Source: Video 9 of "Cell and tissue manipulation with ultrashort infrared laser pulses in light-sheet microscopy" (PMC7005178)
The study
The authors couple a femtosecond infrared laser to a multiview light-sheet microscope (MuVi-SPIM), to manipulate chosen regions of living Drosophila and zebrafish embryos while imaging them in 3D.

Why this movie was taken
It is an optogenetics test during Drosophila gastrulation. Embryos carry a membrane anchor (CIBN::pmGFP), RhoGEF2(DHPH)-CRY2::mCherry, which light recruits to the plasma membrane to activate the Rho pathway, and the membrane marker Gap43::mCherry. The 780 nm pulsed laser targeted a group of dorsal cells; the yellow box in the first frame is most likely that region. Left: cylindrical projection (the embryo surface unrolled) in greyscale, cell outlines bright, probably mCherry; the box puts dorsal near mid-height, and anterior is probably left. Right: cell tracks as lines, colour showing speed (maximum 0.22 µm/s); blank in the first frame. Clock in min:s, 00:00 to 36:15, about 75 s per frame; how time zero relates to activation is not stated. Scale bar 100 µm.

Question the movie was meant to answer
Does local RhoGEF2 recruitment change tissue shape in the targeted region, and how do cells move across the whole embryo over time?

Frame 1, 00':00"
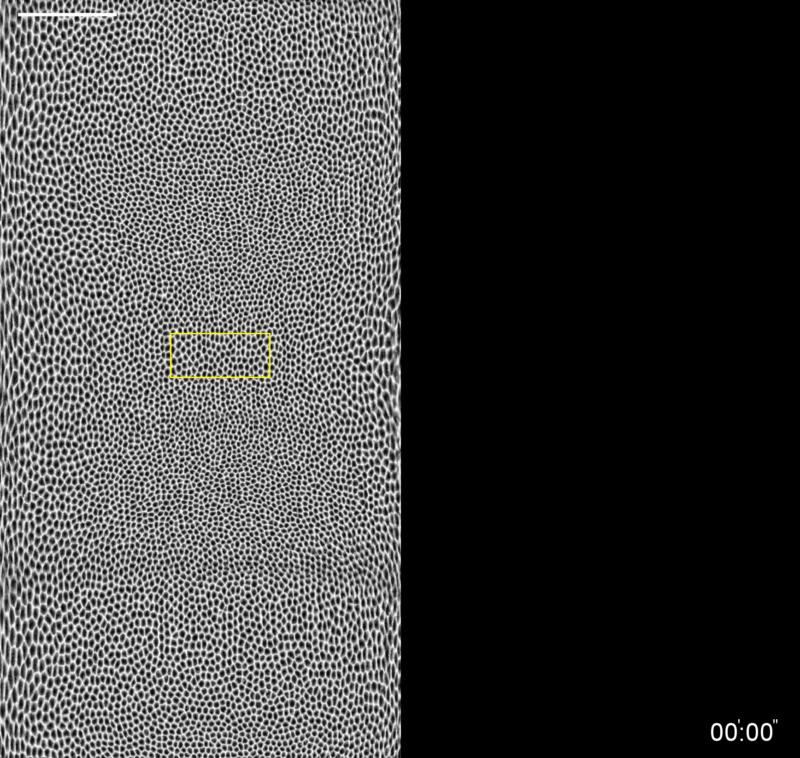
The embryo is a single epithelial sheet, the cellularizing or newly cellularized blastoderm, wrapped around yolk. At this stage roughly 6,000 cells form from one syncytium as membrane grows down between the nuclei. In normal gastrulation, Rho1 activated by RhoGEF2 drives actomyosin contraction at the apices of ventral mesoderm cells, which constrict and fold inward. The posterior midgut also invaginates, the cephalic furrow forms, and the germband extends around the posterior pole. Because the cells adhere to one another, force in one region can move distant ones.

Dorsal cells do not normally make a ventral-type furrow, so they offer a test of sufficiency. Two-photon light should make CRY2 bind the CIBN anchor, bringing the RhoGEF2 catalytic domain to the membrane and switching on Rho signalling in the boxed patch, about 100 by 45 µm.

For now the sheet looks quiescent and continuous: membrane outlines form a closed mosaic of compact polygons, with no ventral or cephalic furrow and no obvious fold. Boxed cells resemble their dorsal neighbours, so any constriction has yet to show. Elongation of cells near the poles is probably mostly stretching from the unrolling. With no tracks yet, motion cannot be judged.

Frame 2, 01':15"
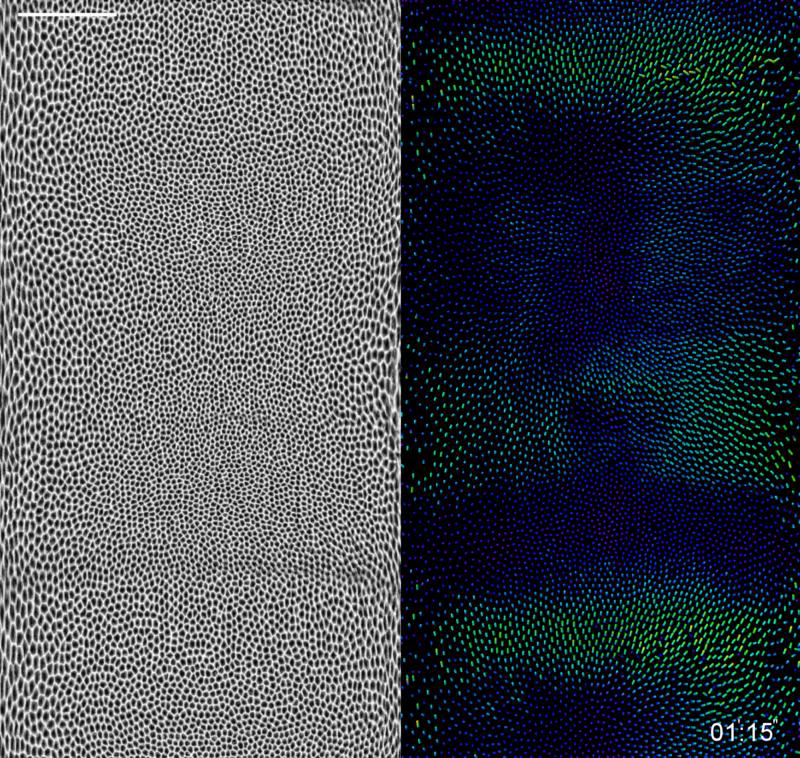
The epithelium keeps its shape through the first 75 s, and the motion shown by the tracks is not yet clearly gastrulation. Outlines stay closed polygons, with no furrow and no row of small apices along the ventral midline. The fastest tracked cells form two bands, each roughly half a circumference from the targeted dorsal patch. The unrolled surface repeats after about 590 µm, so both bands are the same ventral tissue. Followed by their outlines, cells on one ventral flank shift about 3 µm toward the midline while the opposite flank hardly moves. Presumptive mesoderm may be starting to pull, but dorsal cells also shift about 1 µm, and dorsal and ventral tissue slip together along the axis while lateral tissue does not. Such abrupt steps across an intact sheet fit camera views settling against one another better than tissue flow.

Boxed cells still look like their neighbours, and cells around them do not converge on the box. Rho-driven constriction has not visibly begun, perhaps because recruitment and myosin build-up take longer.

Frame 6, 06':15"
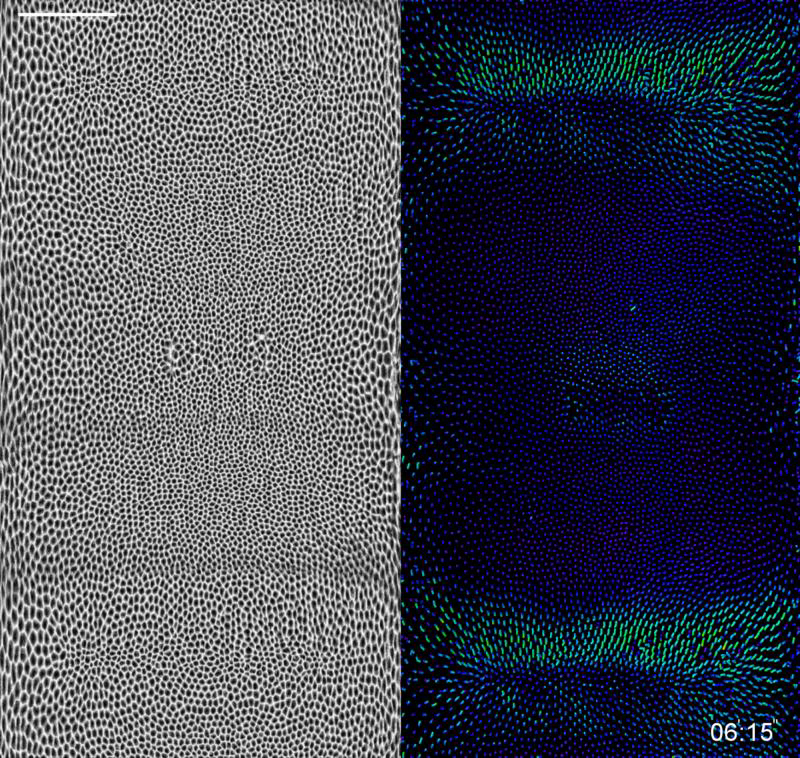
Two separate mechanical programmes are emerging as the early, uneven shift dies away. Dorsal and lateral cells slow to near rest by about 05:00. Ventral speed dips around 03:45 and then rises again, now with a direction that fits gastrulation: cells on the two flanks approach the ventral midline, about 2 µm per 75 s on one side and at most 1 µm on the other. Mesoderm contraction probably pulls on the flanks, though there is still no open furrow.

In the targeted dorsal patch, tracks become active around 05:00, and by 06:15 they form a small cluster amid still neighbours. Membrane brightens at two spots toward the patch's anterior and posterior ends, perhaps from clustered mCherry or crumpled membrane, but laser damage could do the same. Confinement to the box suggests that recruited RhoGEF2 is activating Rho there. Tension has not yet deformed the surroundings, because the cell rows flanking the patch stay about 76 µm apart.

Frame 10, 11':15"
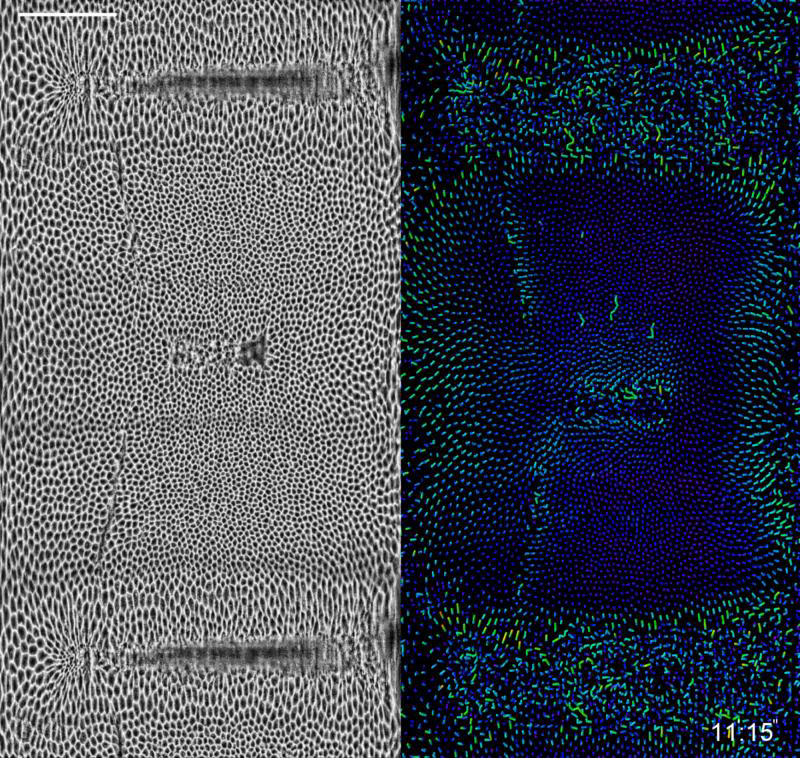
Both mechanical programmes now reshape the sheet. Ventrally, cells along the midline have small apices by 07:30 and the mesoderm then invaginates: a furrow appears by 10:00, first posteriorly, and extends anteriorly by 11:15. Both flanks move toward it, up to about 5-8 µm in 75 s, and stretch. Cells around its anterior end form a radial array, showing that apical contraction pulls through adhesive junctions. The jumbled ventral tracks probably reflect failed tracking as cells leave the surface.

The targeted patch contracts in parallel. Flanking cells move inward from both sides, more from one, so rows about 15 µm outside the patch close from about 76 to 69 µm by 08:45; dorsolateral tissue alongside expands slightly instead. The patch's membranes crumple, and its posterior end darkens by 10:00 as if sinking. This fits Rho-driven constriction, which in other embryos takes activated dorsal cells off the surface within about 6 min [PMC6006163]; damage or bleaching could add to the darkening, but would not by itself explain the inward pull.

The cephalic furrow cuts in on both flanks but not dorsally; it normally starts as paired lateral indentations [PMC12527948], so the patch need not be blocking it yet.

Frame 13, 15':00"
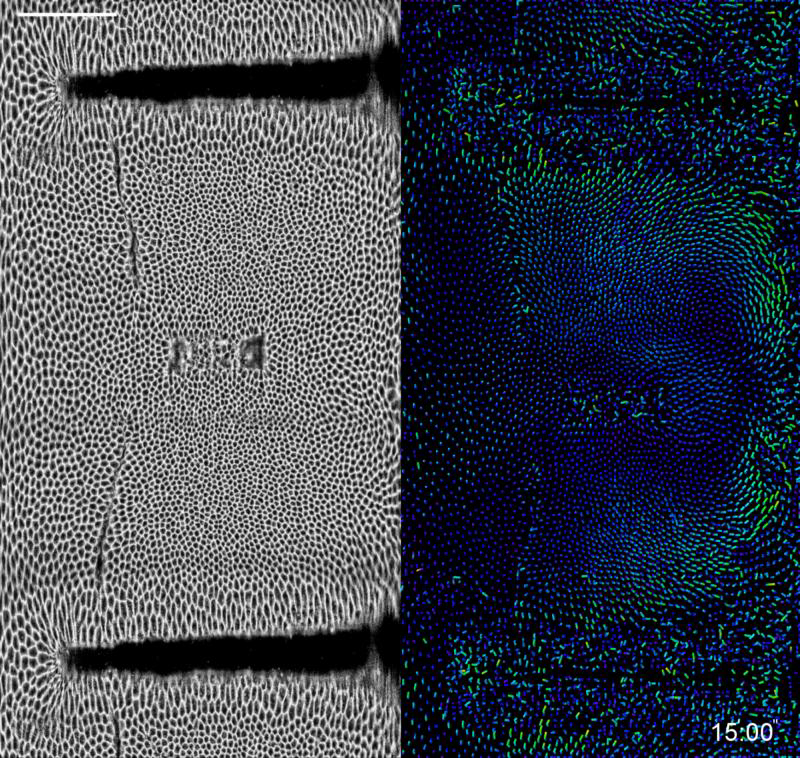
The mesoderm completes most of its internalization here, and a second, larger flow starts. The ventral furrow deepens and lengthens until 13:45, then by 15:00 it gapes from ahead of the cephalic furrow back to the posterior pole. This late, fast step resembles the rapid second phase of normal embryos, when the furrow sinks while the lateral ectoderm moves ventrally as a cohort [PMC4846315]. Here too both flanks advance about 3-4 µm toward the gap in the last 75 s, and cells at its edge stay stretched.

Behind the cephalic furrow, posterior flank cells now also move 3-4 µm toward the pole, so the tracks curve into two mirror-image whorls, while the head slows. That suits the start of posterior midgut movement and germband extension.

The targeted patch keeps crumpled membranes, but its pull fades: neighbours drawn in earlier partly spring back, and no deep fold forms. Its dark spots vary between its two ends, so the earlier posterior depression was not a steadily growing indentation. Contraction may have stalled against neighbouring tension or relaxed. The patch does not visibly prevent either major movement.

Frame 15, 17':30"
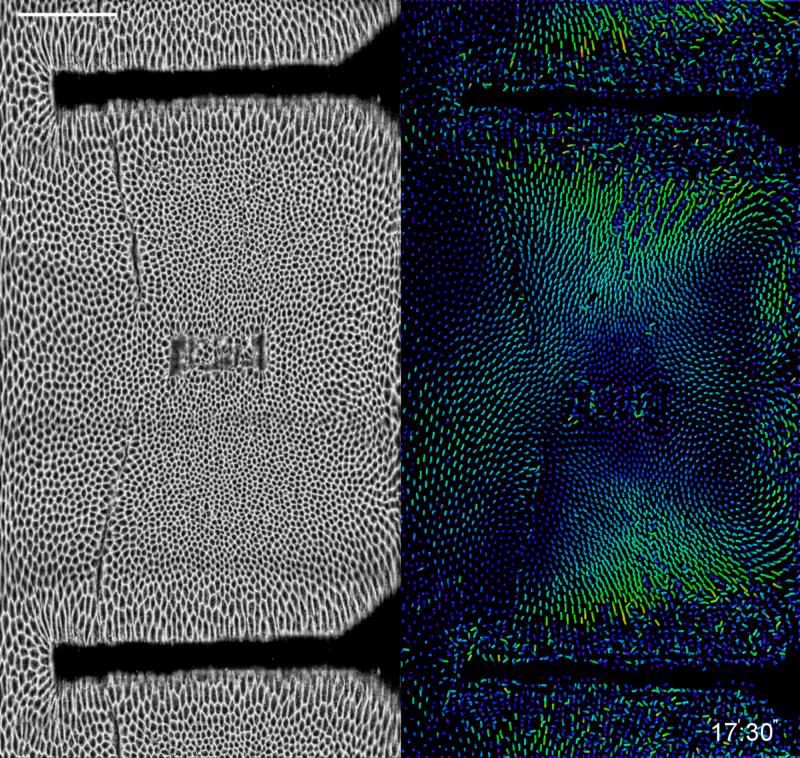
The ectoderm now takes over as the main moving tissue. Cells on both flanks move toward the ventral gap at about 4-5 µm per 75 s, fastest near its edge, where they stay stretched: internalizing mesoderm pulls on its neighbours, and in other embryos the lateral ectoderm must be free to move for the furrow to sink [PMC4846315]. The posterior whorls persist, and dorsal cells behind the patch start forward, but poleward motion in the whorls' outer arcs weakens, so the flow is mainly dorsoventral. The gap's anterior end broadens and the pole end flares abruptly, perhaps as midgut tissue sinks, though absence from the unrolled surface does not mean torn tissue.

The targeted patch has crumpled membranes and dark ends. Its surroundings remain drawn in: the surface enclosed by cells just outside it is still about 10% smaller than at 05:00, whereas comparable dorsolateral areas have grown, so a local contraction persists. Cells around it are nearly still, as the dorsal midline would be between mirror-image flows. Head cells move obliquely, with a net turn of about 1 µm per frame toward one flank that is absent at the rear, so the head twists slightly rather than the whole embryo rotating.

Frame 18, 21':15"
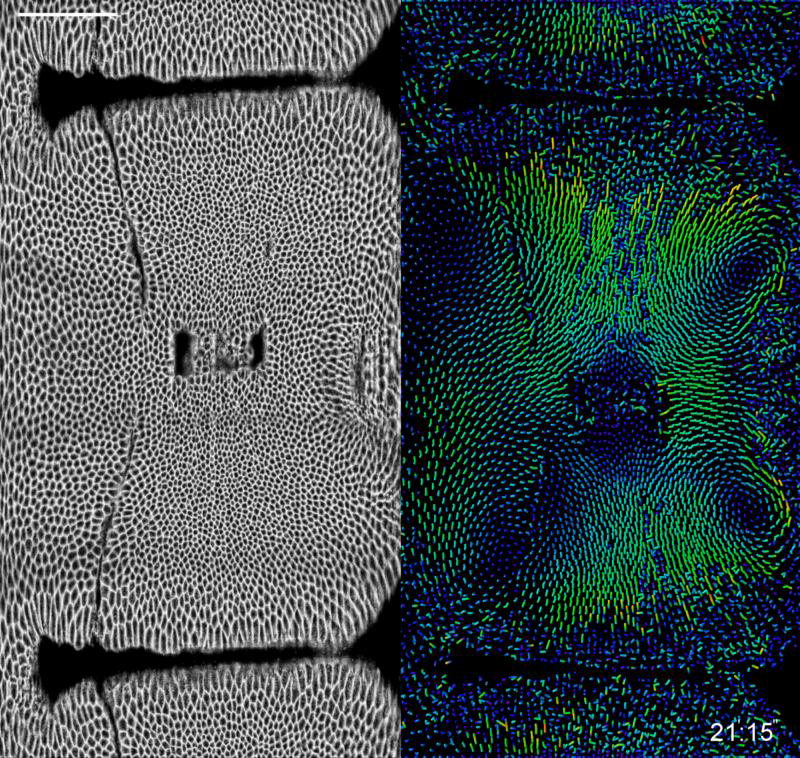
The germband now extends in earnest as posterior midgut movement carries the posterior pole tissue dorsally. A crescent of narrow, crowded apices enters the dorsal posterior surface by 20:00, with larger cells behind it, probably the pole cells, and moves anteriorly by 21:15. Between it and the patch, dorsal cells move forward about 3 µm per 75 s, while posterior flank cells move rearward and ventrally, so the lateral whorls strengthen around still centres. The ventral gap narrows and nearly closes posteriorly, confirming that the flanks converge, but broadens at its anterior end, where the cephalic furrow now meets it.

The targeted patch lies where axial flows meet: until 20:00 dorsal head cells move back about 2 µm per 75 s while cells behind come forward. Its centre stays still, but cell rows just beyond its two ends close by about 14 µm, and the ends blacken, posterior first and then anterior. Tissue is therefore probably tucking in at both ends, as folds rather than simple damage. Stillness at a meeting point needs no anchor, although Rho-driven stiffening or laser-induced attachment to the vitelline membrane could add one.

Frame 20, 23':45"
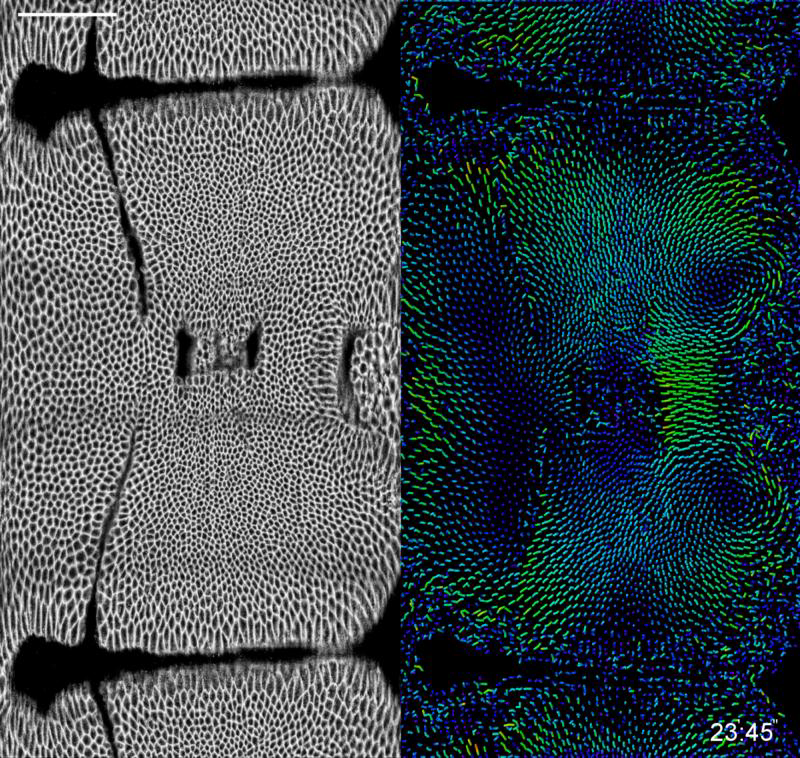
The posterior midgut is now folding inward while it is carried forward. A dark cleft opens by 22:30 between the dorsal epithelium and a cluster of large, rounded cells, probably pole cells riding on the midgut plate, and deepens by 23:45. Dorsal cells ahead of it are drawn out along the body axis, pointing into the cleft. The front advances roughly 10 µm, consistent with apical contraction in the plate plus a push from the extending germband.

Circumferential flow on both flanks slows to 1-2 µm per 75 s while fast axial motion persists just behind the patch, so ventral convergence is easing as axial flow takes over. The ventral gap nevertheless lengthens into the head. The cephalic furrow widens on both flanks but still does not cross dorsally; in another embryo of this study without Rho activation it crosses the dorsal midline by about this stage, so the active patch may be holding it open, though one embryo proves little.

The targeted patch is compressed from behind: cells beyond its posterior end advance about 7 µm while those ahead of it shift back less than 2 µm. Its still zone extends laterally well beyond the targeted cells, which fits adhesive coupling, although part of the straight posterior boundary could be a view-fusion seam.

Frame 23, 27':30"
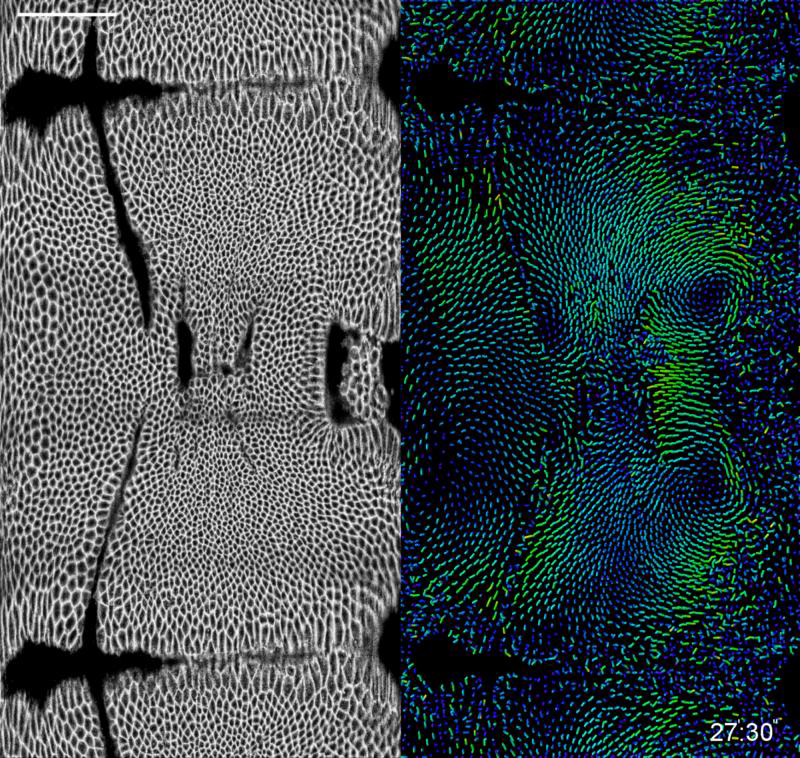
The ventral ectoderm now seals over the internalized mesoderm, while the germband keeps carrying the posterior midgut forward. The gap closes from the rear by 26:15 and becomes a thin seam along most of the trunk by 27:30, but stays open in the head and just behind the cephalic furrow. The midgut cleft widens as its anterior edge advances roughly 17 µm, and a second dark gap opens behind the pole cells as the epithelium beneath them sinks.

The targeted patch loses much of its crumpled texture, and polygonal outlines lie between its end slits. The surface enclosed by neighbouring cells has by now shrunk to about 70% of its starting area, so many of these polygons may be neighbours that closed over sunken cells rather than targeted cells that recovered. The slits lengthen around the circumference, joined by faint creases on both flanks. They lie about 40 and 115 µm behind the cephalic furrow, matching two dorsal folds (about 40 and 125 µm) in an embryo of this study without Rho activation, so the patch probably biases endogenous folds rather than creating new ones.

Head cells swirl unevenly, forward on one flank and back on the other, with little net turning about the long axis.

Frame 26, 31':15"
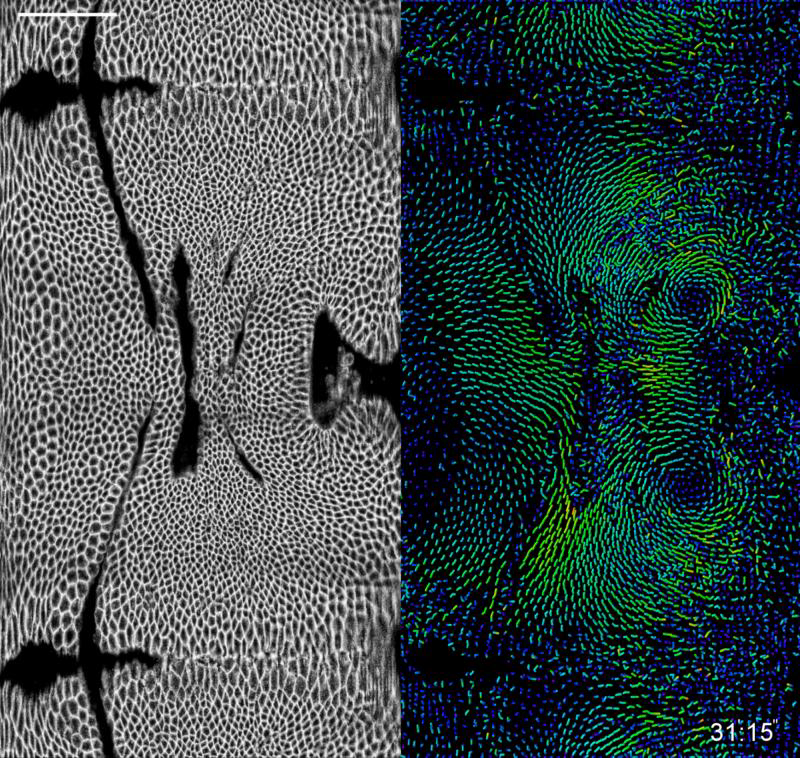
The dorsal epithelium now buckles into long transverse folds. The fold at the targeted patch's anterior edge lengthens from about 70 to 235 µm around the circumference, first on one flank; on the other, cells blur by 30:00 and leave the surface by 31:15. It runs far beyond the boxed cells, and oblique creases grow behind it on both flanks. This favours endogenous dorsal folds, which in other embryos begin with adherens junctions shifting basally, without a change in myosin activity [PMC8675927]. The posterior creases remain interrupted at the patch, so RhoGEF2 may still have altered them. In other work, dorsal furrows made by activating Rho mostly revert, but pockets sometimes persist where the dorsal folds form [PMC7717907], so an early local indentation could have seeded this one.

Dorsal head cells move about 2 µm per 75 s back toward the anterior fold while cells at the targeted site move about 2 µm forward, so the fold is taking up tissue from both sides.

The midgut's front advances another 15-20 µm. The pole cells shrink to a few at the surface, probably sinking into the pocket, as dark openings before and behind them merge. Both posterior whorls strengthen as germband extension continues.

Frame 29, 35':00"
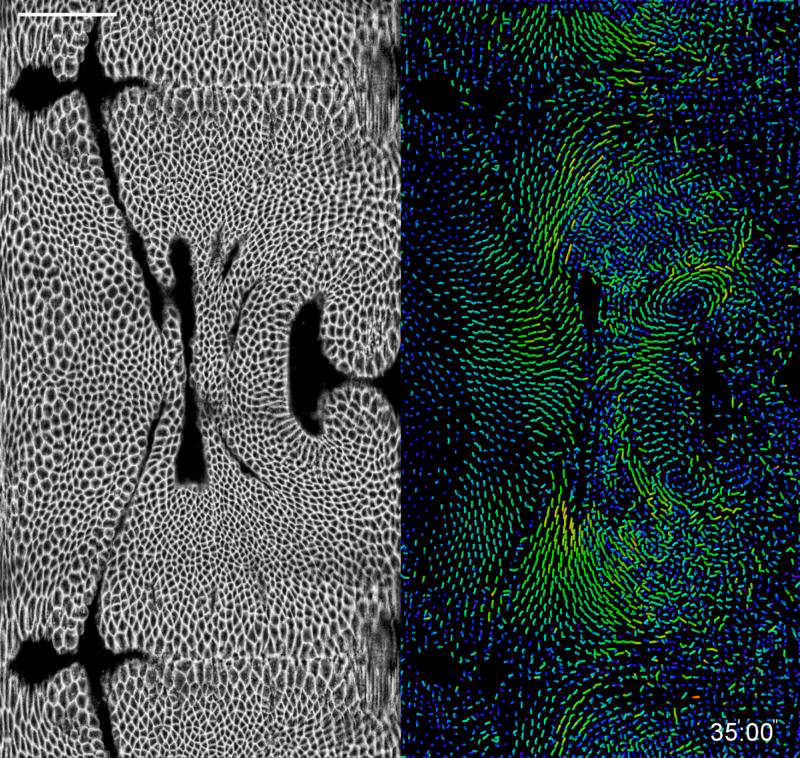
The germband closes in around the posterior midgut pocket as the pocket sinks and travels forward. The last pole cells leave the surface by about 33:45, probably carried into the pocket, whose opening widens into a crescent. Cells along its rim, especially at the corners, line up radially, as if pulled by the invaginating tissue. Behind it, left and right epithelial lips converge across the dorsal midline until only a thin slit separates them.

The crescent's front advances about 20-25 µm while the posterior dorsal creases barely move, so the dorsal sheet between them shortens from roughly 75 to 55 µm. Folding probably absorbs some of this compression. The anterior fold lengthens slightly and reaches the cephalic furrow on one flank, while cells still converge on it from the head. Germband extension is still accelerating: ventrolateral cells at mid-trunk to posterior level move rearward at about 5 rising to 7 µm per 75 s. The whorls look less orderly, but that probably reflects lost tracks rather than slowing.

Cells at the targeted site remain polygonal and now drift about 3-4 µm per 75 s, forward and toward one flank, so the patch is no longer a still island. The creases behind it still stop short of each other: any lasting RhoGEF2 effect looks local and subtle.

